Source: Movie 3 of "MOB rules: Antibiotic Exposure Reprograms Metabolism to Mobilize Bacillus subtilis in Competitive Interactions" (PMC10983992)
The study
The authors grow B. subtilis NCIB 3610 colonies on 1.5% agar with or without a subinhibitory dose of chloramphenicol (1 µM), and study gene expression, metabolites and sliding motility (flagellum-independent surface spreading).

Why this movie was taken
It follows two promoters over time in whole colonies. Each strain carries a promoter fused to the luciferase operon luxABCDE, so light reports promoter activity; the signal turns over fairly quickly, so rises and falls can both be seen. Left: PpdhA-lux (pyruvate dehydrogenase, carbon metabolism). Right: PpucA-lux (purine catabolism, nitrogen metabolism). The blue-green signal is presumably luminescence. The strains are probably wild type on chloramphenicol, but the frames seen do not state background or treatment. The file opens with a title card. A label says the time-lapse was recorded over 120 h; frame interval not given. Scale bar 1 cm.

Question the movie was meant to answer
When and where in the colony is each promoter active, and how does this change over time?

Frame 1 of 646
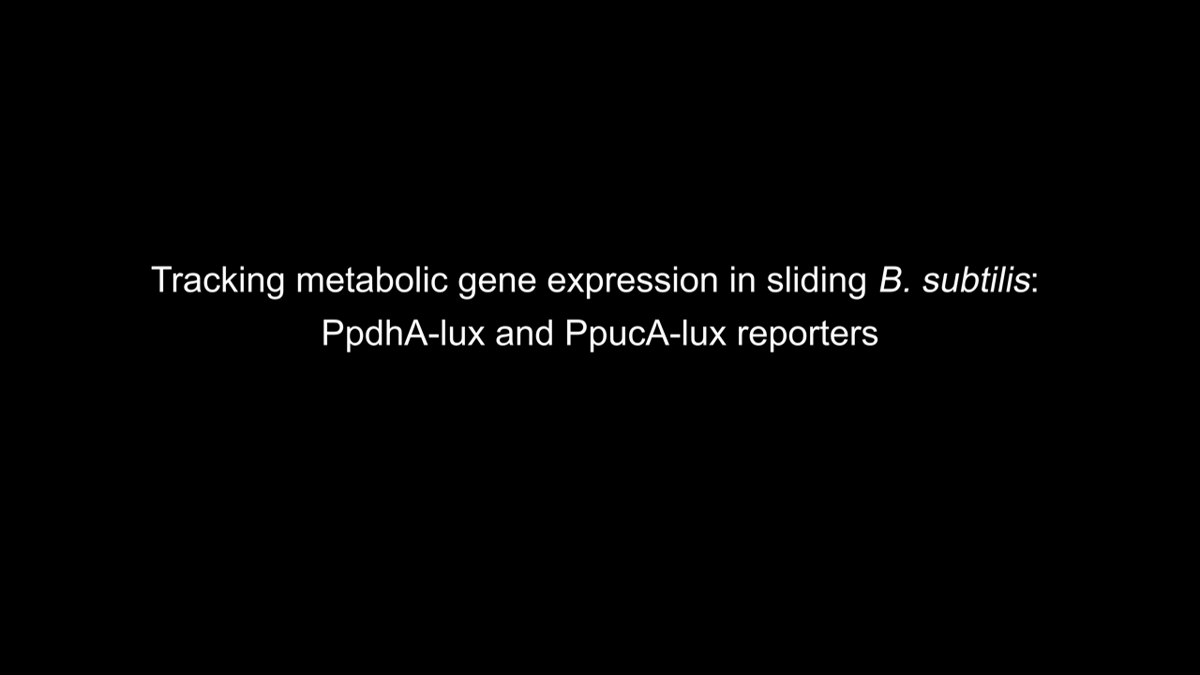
The system is a surface colony of *Bacillus subtilis* NCIB 3610 that can spread without flagella. In sliding, growing cells push outward while secreted surfactin, and in this species also exopolysaccharide and the coat protein BslA, ease their movement over the agar. The title card calls these colonies sliding; if chloramphenicol is present, as is probable, it binds the 50S ribosomal subunit and partly slows protein synthesis without stopping growth.

The two reporters probe how the cells feed that expansion. PdhA is part of pyruvate dehydrogenase, which turns pyruvate into acetyl-CoA, linking glycolysis to the TCA cycle and lipid synthesis. PucA belongs to the purine-degradation pathway, which salvages nitrogen; in other work, the puc genes respond to nitrogen limitation through TnrA and to pathway intermediates through PucR. PdhA promoter activity might therefore track carbon flux in well-fed cells, and PucA activity cells short of preferred nitrogen, but that is only an expectation.

Luciferase also needs oxygen, FMNH2 and a fatty aldehyde made with ATP and NADPH, so dim light could mean starved or oxygen-poor cells as well as a quiet promoter.

No colony is visible yet, so this frame says nothing about growth, sliding or the activity of either promoter.

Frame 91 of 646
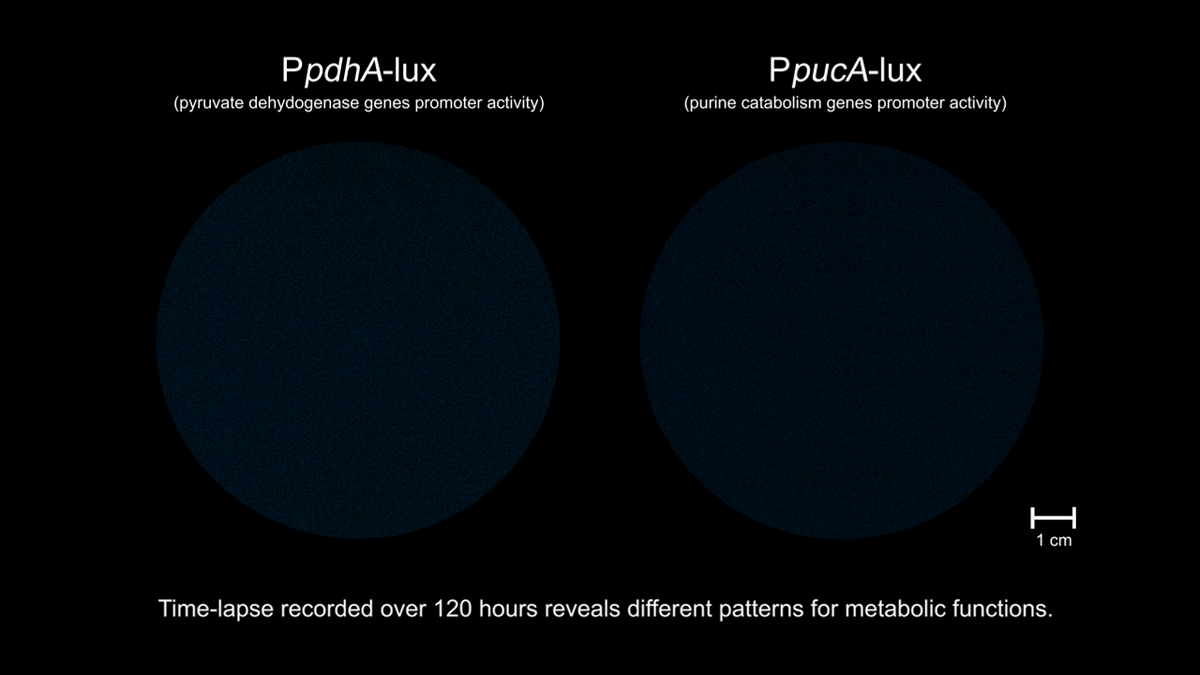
Neither population yet makes enough light to stand out, so the colonies are probably still at or near inoculation, with too few cells for either promoter's output to be detected. Both Petri-dish-sized fields, about 9 cm across by the scale bar, show only even, grainy background with no spot where an inoculum would sit. The PpdhA plate looks slightly lighter overall, but cells would glow only where they grow, so a haze filling the whole dish is most likely camera background and not stronger pyruvate dehydrogenase expression.

Darkness here does not mean that the promoters are off. Freshly spotted cells must adapt, divide and build up luciferase before a colony becomes visible, and partial inhibition of translation, if chloramphenicol is present, could lengthen that delay. Only luminescence is shown, so dim or non-expressing cells would also be invisible. This frame therefore serves as the baseline: a local glow later would mark cells expressing the reporter.

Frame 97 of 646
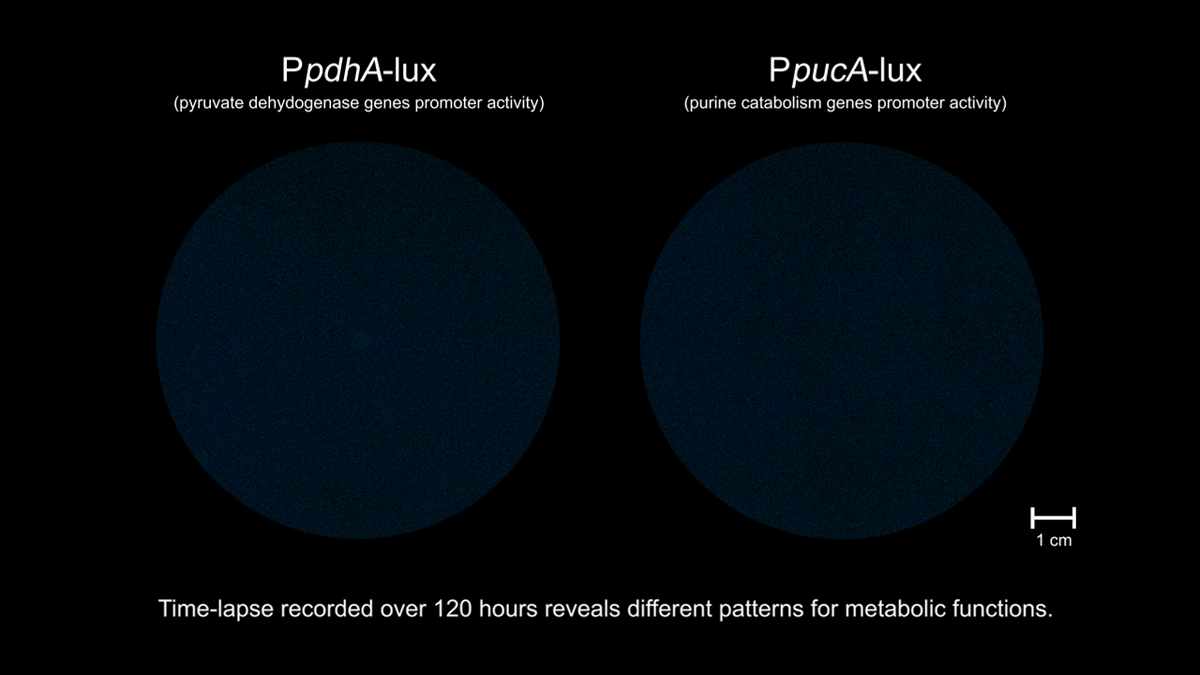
The PpdhA cells are now probably numerous and active enough for their combined light to rise just above background. A very faint patch a few millimetres across appears at the plate centre, where an inoculum would sit, and persists over the last few frames, so it is unlikely to be noise. These founder cells are probably dividing on readily used carbon, with pyruvate dehydrogenase feeding acetyl-CoA to the TCA cycle and to lipids for new membrane. Light from the whole patch cannot separate more cells from more expression per cell, and no spreading is visible yet.

The PpucA plate shows no such spot. Its cells may still have preferred nitrogen and so little reason to break down purines, but a weaker promoter or fewer cells would look the same. Its overall haze has risen to match the PpdhA plate without any local glow, which supports the earlier reading of haze as background.

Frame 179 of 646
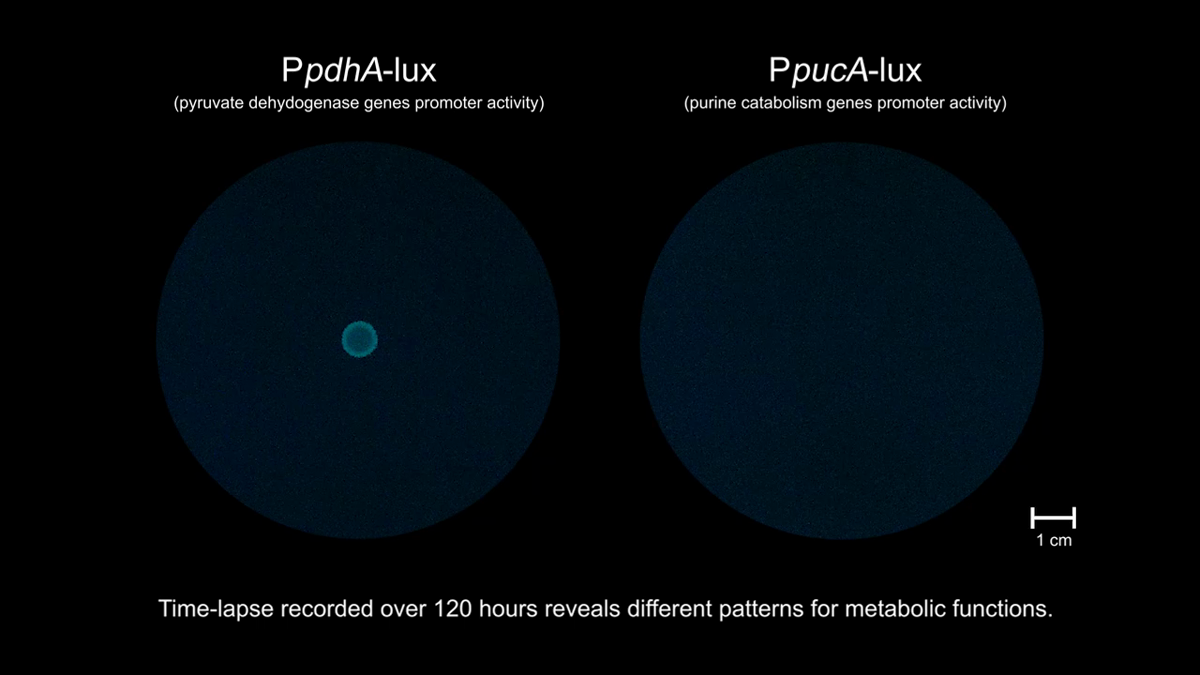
The PpdhA population first switches on across the whole founder patch, then expands outward while strong expression becomes confined to its margin. The patch brightens steeply at a width of about 5-6 mm, so its cells are probably multiplying and raising pyruvate dehydrogenase expression in place. The light peaks roughly midway through the interval and then falls, and fast widening comes only after this peak, reaching about 9 mm with a finely scalloped edge; growth and early sliding could both produce this.

After the peak, the founder cells lose about two thirds of their light while the rim falls to roughly half of that early maximum. The strong first burst is therefore short, and no part of the colony keeps it up. Rim cells meet fresh agar and air, so they probably hold a higher carbon flux, while inner cells deplete local nutrients and lower PpdhA activity. Low oxygen or reducing power limiting luciferase, or thinning of the cell layer, could also dim the centre.

The PpucA strain remains undetectable, which fits purine catabolism being little used early, although its colony cannot be seen to confirm comparable growth.

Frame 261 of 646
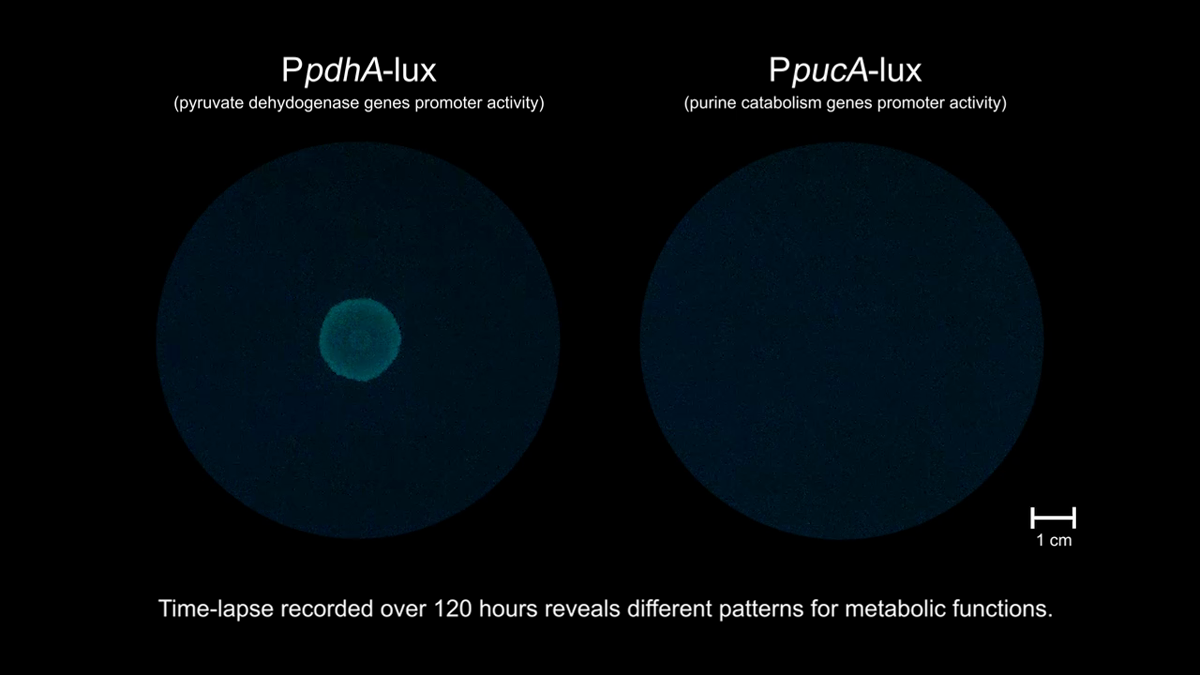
The PpdhA front speeds up as the colony spreads from about 9 to 19.5 mm across, its rate rising by roughly a third to a half over the interval. The actively pushing belt is therefore probably still building up, through more growing cells and perhaps more secreted surfactant and matrix. Sliding probably contributes, but the light alone cannot separate surfactant-aided spreading from growth at the edge.

The interior first keeps dimming behind a bright margin, then regains light from about the middle of the interval. This recovery is centred on the original founder patch, about 5 mm across and brightest in a faint ring near its border, while cells just outside the patch stay at their low. The founders therefore differ from the cells that spread from them, probably in density or physiology. They may be resuming carbon flux on overflow products such as acetoin, or on nutrients diffusing in from below; local thickening or better oxygen supply to luciferase could also explain it. The margin stays brightest although it fades somewhat, so the highest PpdhA activity remains with the cells on fresh agar.

PpucA remains undetectable, so purine catabolism shows no detectable rise during this period.

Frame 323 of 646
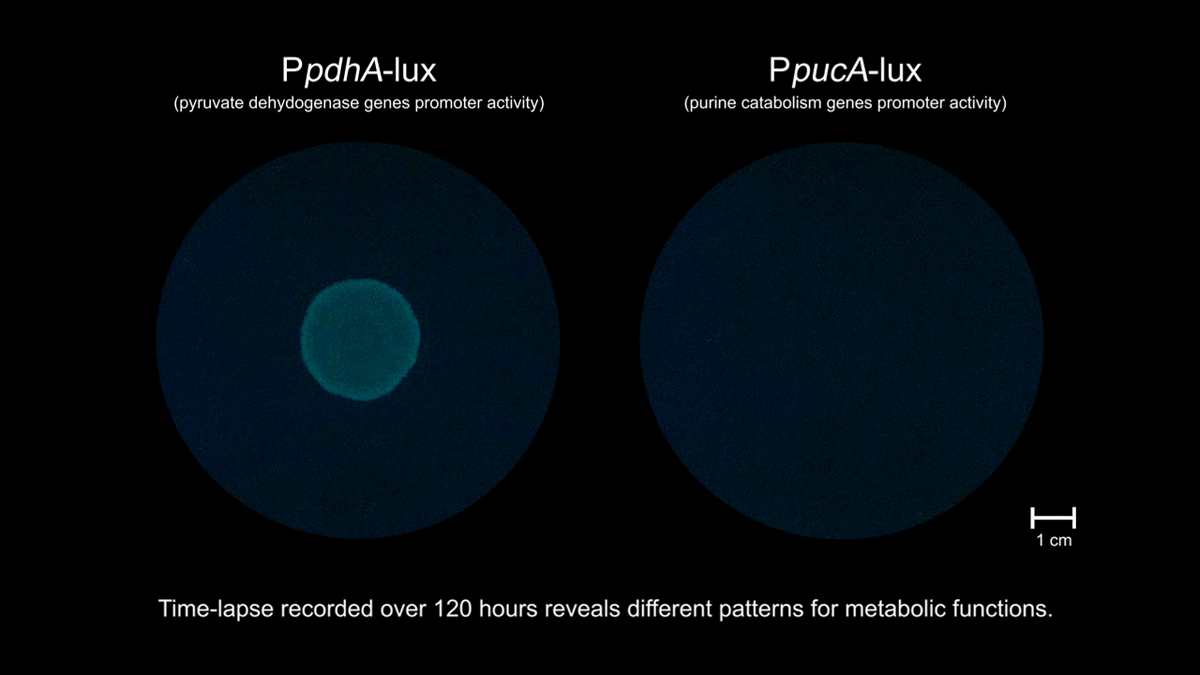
The PpdhA population now advances at a constant pace, from about 19.5 to 28 mm across, roughly doubling its area while keeping a similar brightness per area. Total pyruvate dehydrogenase reporter output therefore rises mainly because more surface is occupied, not because each patch becomes brighter. Constant-speed widening fits an outer belt of growing cells being pushed outward while the interior adds little to the advance. Sliding would work this way, though edge growth alone could too.

The interior first evens out, and the founder ring blends into its surroundings, so carbon flux there is probably sustained by nutrients from the agar or by reused overflow products. Late in the interval, light falls slightly again, first in the cells just outside the founder patch, while the founders stay a little brighter than these neighbours. The decline therefore does not simply follow cell age. Cells of this zone may be starting to lower PpdhA activity or losing energy or oxygen for luciferase, but the difference is slight.

PpucA light remains undetectable, so if that colony is expanding similarly, spreading at this stage needs little purine catabolism.

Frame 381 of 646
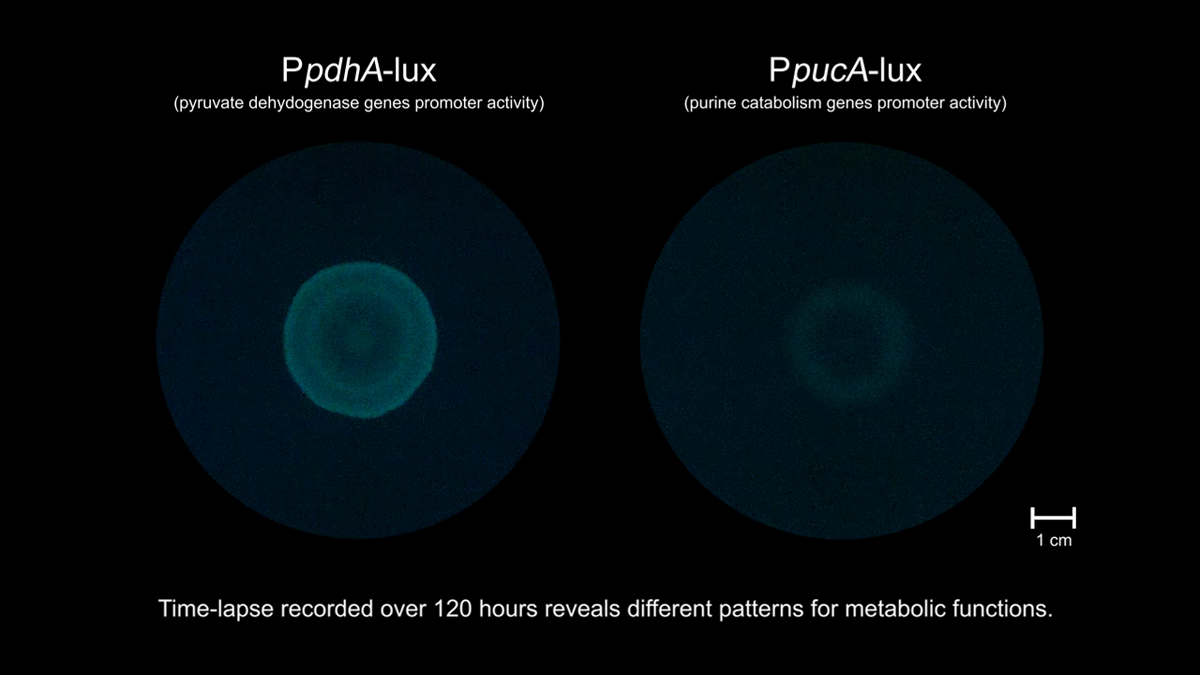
The PpucA population now switches on purine catabolism, first as a ring and not at the founder site. Faint light appears about midway through the interval and strengthens in a ring about 21 mm across at its brightest, as its outer limit moves from about 27 to 29 mm around a darker centre. This colony has therefore spread too, despite having been undetectable. If it matches the PpdhA colony, the ring lies well behind the leading edge, where cells may have used up preferred nitrogen, relieving repression and letting them salvage purines, perhaps from RNA turnover or dead neighbours.

The PpdhA colony still advances steadily, from about 28 to 36 mm, but its interior dims over a widening zone about 19 mm across, sparing a faint founder spot. This supports the earlier suspicion of central decline: carbon flux probably stays high in the outer belt while older cells slow down. The belt has two parts, a bright rim and a weaker crest about 6 mm further in. The PpucA ring would straddle the belt's inner side, so purine use seems to join carbon metabolism there, not simply replace it. Both dark centres could also reflect limited oxygen or reducing power for luciferase.

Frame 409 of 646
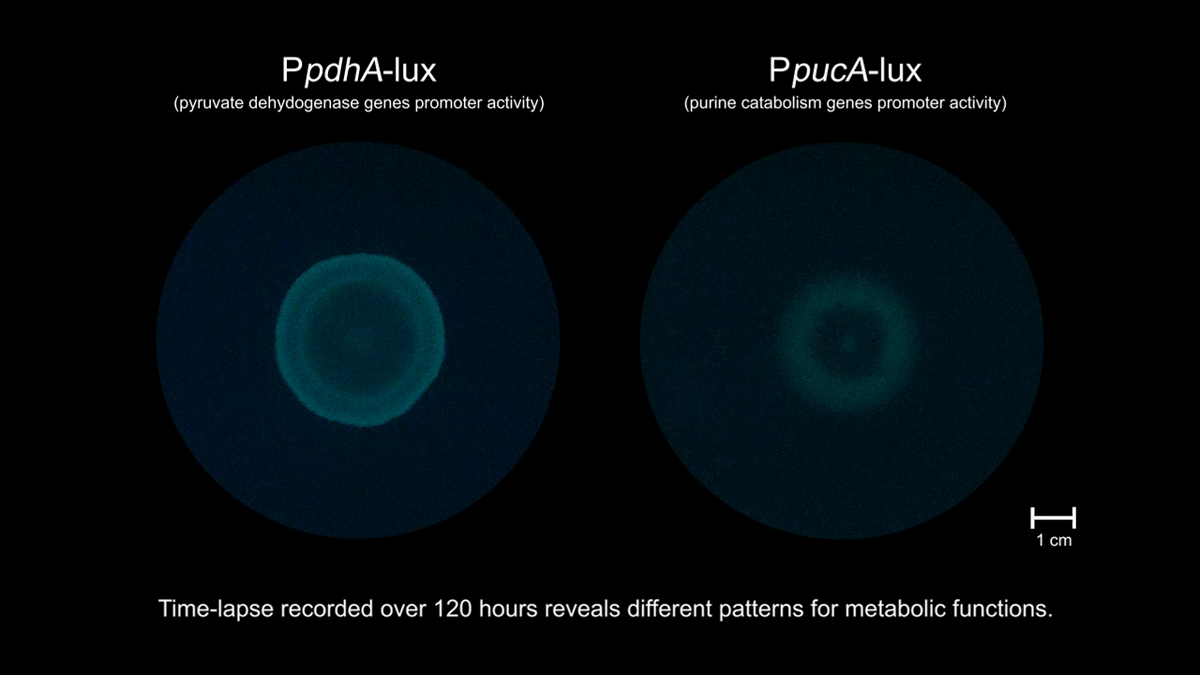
The PpucA population strengthens purine catabolism in its ring and now also at the founder site. The ring nearly doubles in brightness while its outer limit moves from about 29 to 34 mm across and its dark middle widens slightly. A central spot, barely detectable as the interval opens, grows steadily but covers only about 3 mm, less than the founder patch seen with PpdhA. Founder cells, probably the oldest and densest, may be recycling purines from dead neighbours, while the cells between spot and ring stay dim.

The PpdhA colony advances from about 36 to 40 mm, but its dim interior widens faster, from about 19 to 25 mm, so the high-expression belt narrows. Carbon flux is probably falling outward through the colony as local nutrients run down.

If the two colonies match, the PpucA ring peaks near the belt's inner boundary, where PpdhA falls. Light there shows that luciferase still works, which favours real PpdhA down-regulation and a carbon-to-nitrogen-scavenging transition. The region dim in both remains ambiguous: inactive promoters, or cells short of oxygen or energy.

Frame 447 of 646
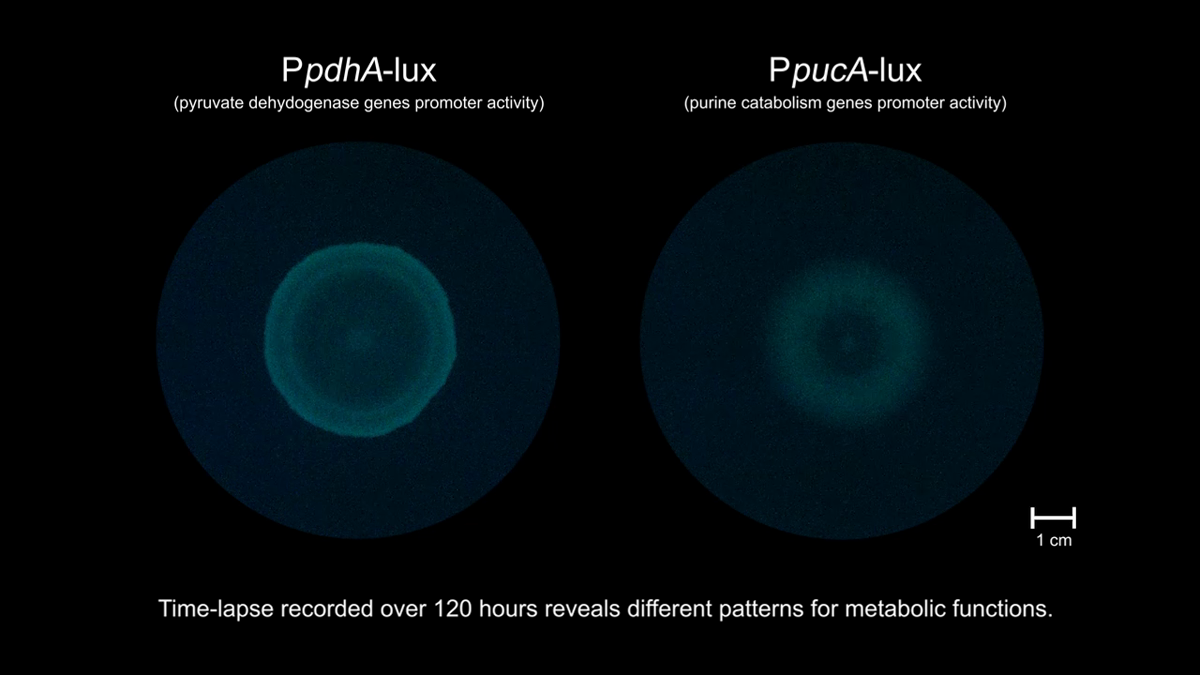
The colony now carries its carbon-metabolism zone outward as a travelling belt, while purine catabolism reaches its strongest level behind it. The PpdhA edge advances from about 40 to 45 mm and the dim interior widens nearly in step, from about 25 to 31 mm. The belt is therefore hardly narrowing any more and holds near 7 mm on each side. Cells probably keep high carbon flux for a limited time after reaching fresh agar, then lower PpdhA as local nutrients run down.

The PpucA ring brightens by about a fifth, peaks roughly two thirds of the way through the interval, and then begins to dim. Its outer limit moves from about 34 to 40 mm while its inner boundary stays almost fixed, so newly depleted cells join outside while inner cells keep expressing the pathway. If the colonies match, much of this ring now lies where PpdhA is dim, strengthening the case for real PpdhA down-regulation there.

The founder cells go through the same rise and fall on the PpucA plate: their spot peaks near the middle of the interval and then weakens. On the PpdhA plate the founder patch starts to regain light toward the end, so purine use may be giving way to another supply there.

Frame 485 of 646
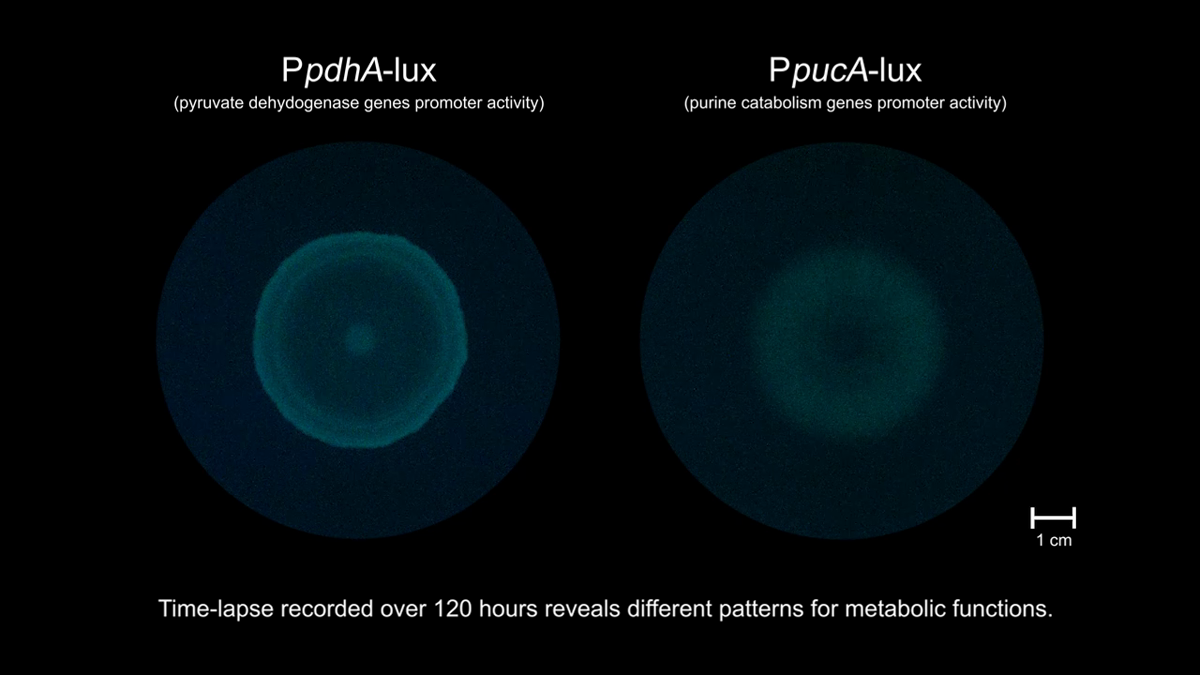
The founder cells now raise pyruvate dehydrogenase expression again while their purine-catabolism signal disappears. The PpdhA founder spot brightens in the first two thirds of the interval, then holds as a distinct patch about 6 mm across, inside an interior that otherwise stays dim. These cells are therefore alive and still have energy and oxygen for luciferase. They probably have a new carbon supply, perhaps from lysed neighbours or reused overflow products, though better oxygenation could also raise their light.

The PpucA ring dims at its crest while its crest and outer limit move outward, the limit going from about 40 to 46 mm. The inner cells a few millimetres from the centre keep almost the same weak light, so the zone looks flatter and more disc-like mainly because the bright ring fades. The founder spot blends away, leaving the centre the darkest part. Purine use is therefore moving outward with newly depleted cells and declining in those that turned it on first; any spread inward is slight.

The PpdhA edge still advances, from about 45 to 50 mm, with its belt near 7 mm wide, so front cells continue the same carbon-rich phase.

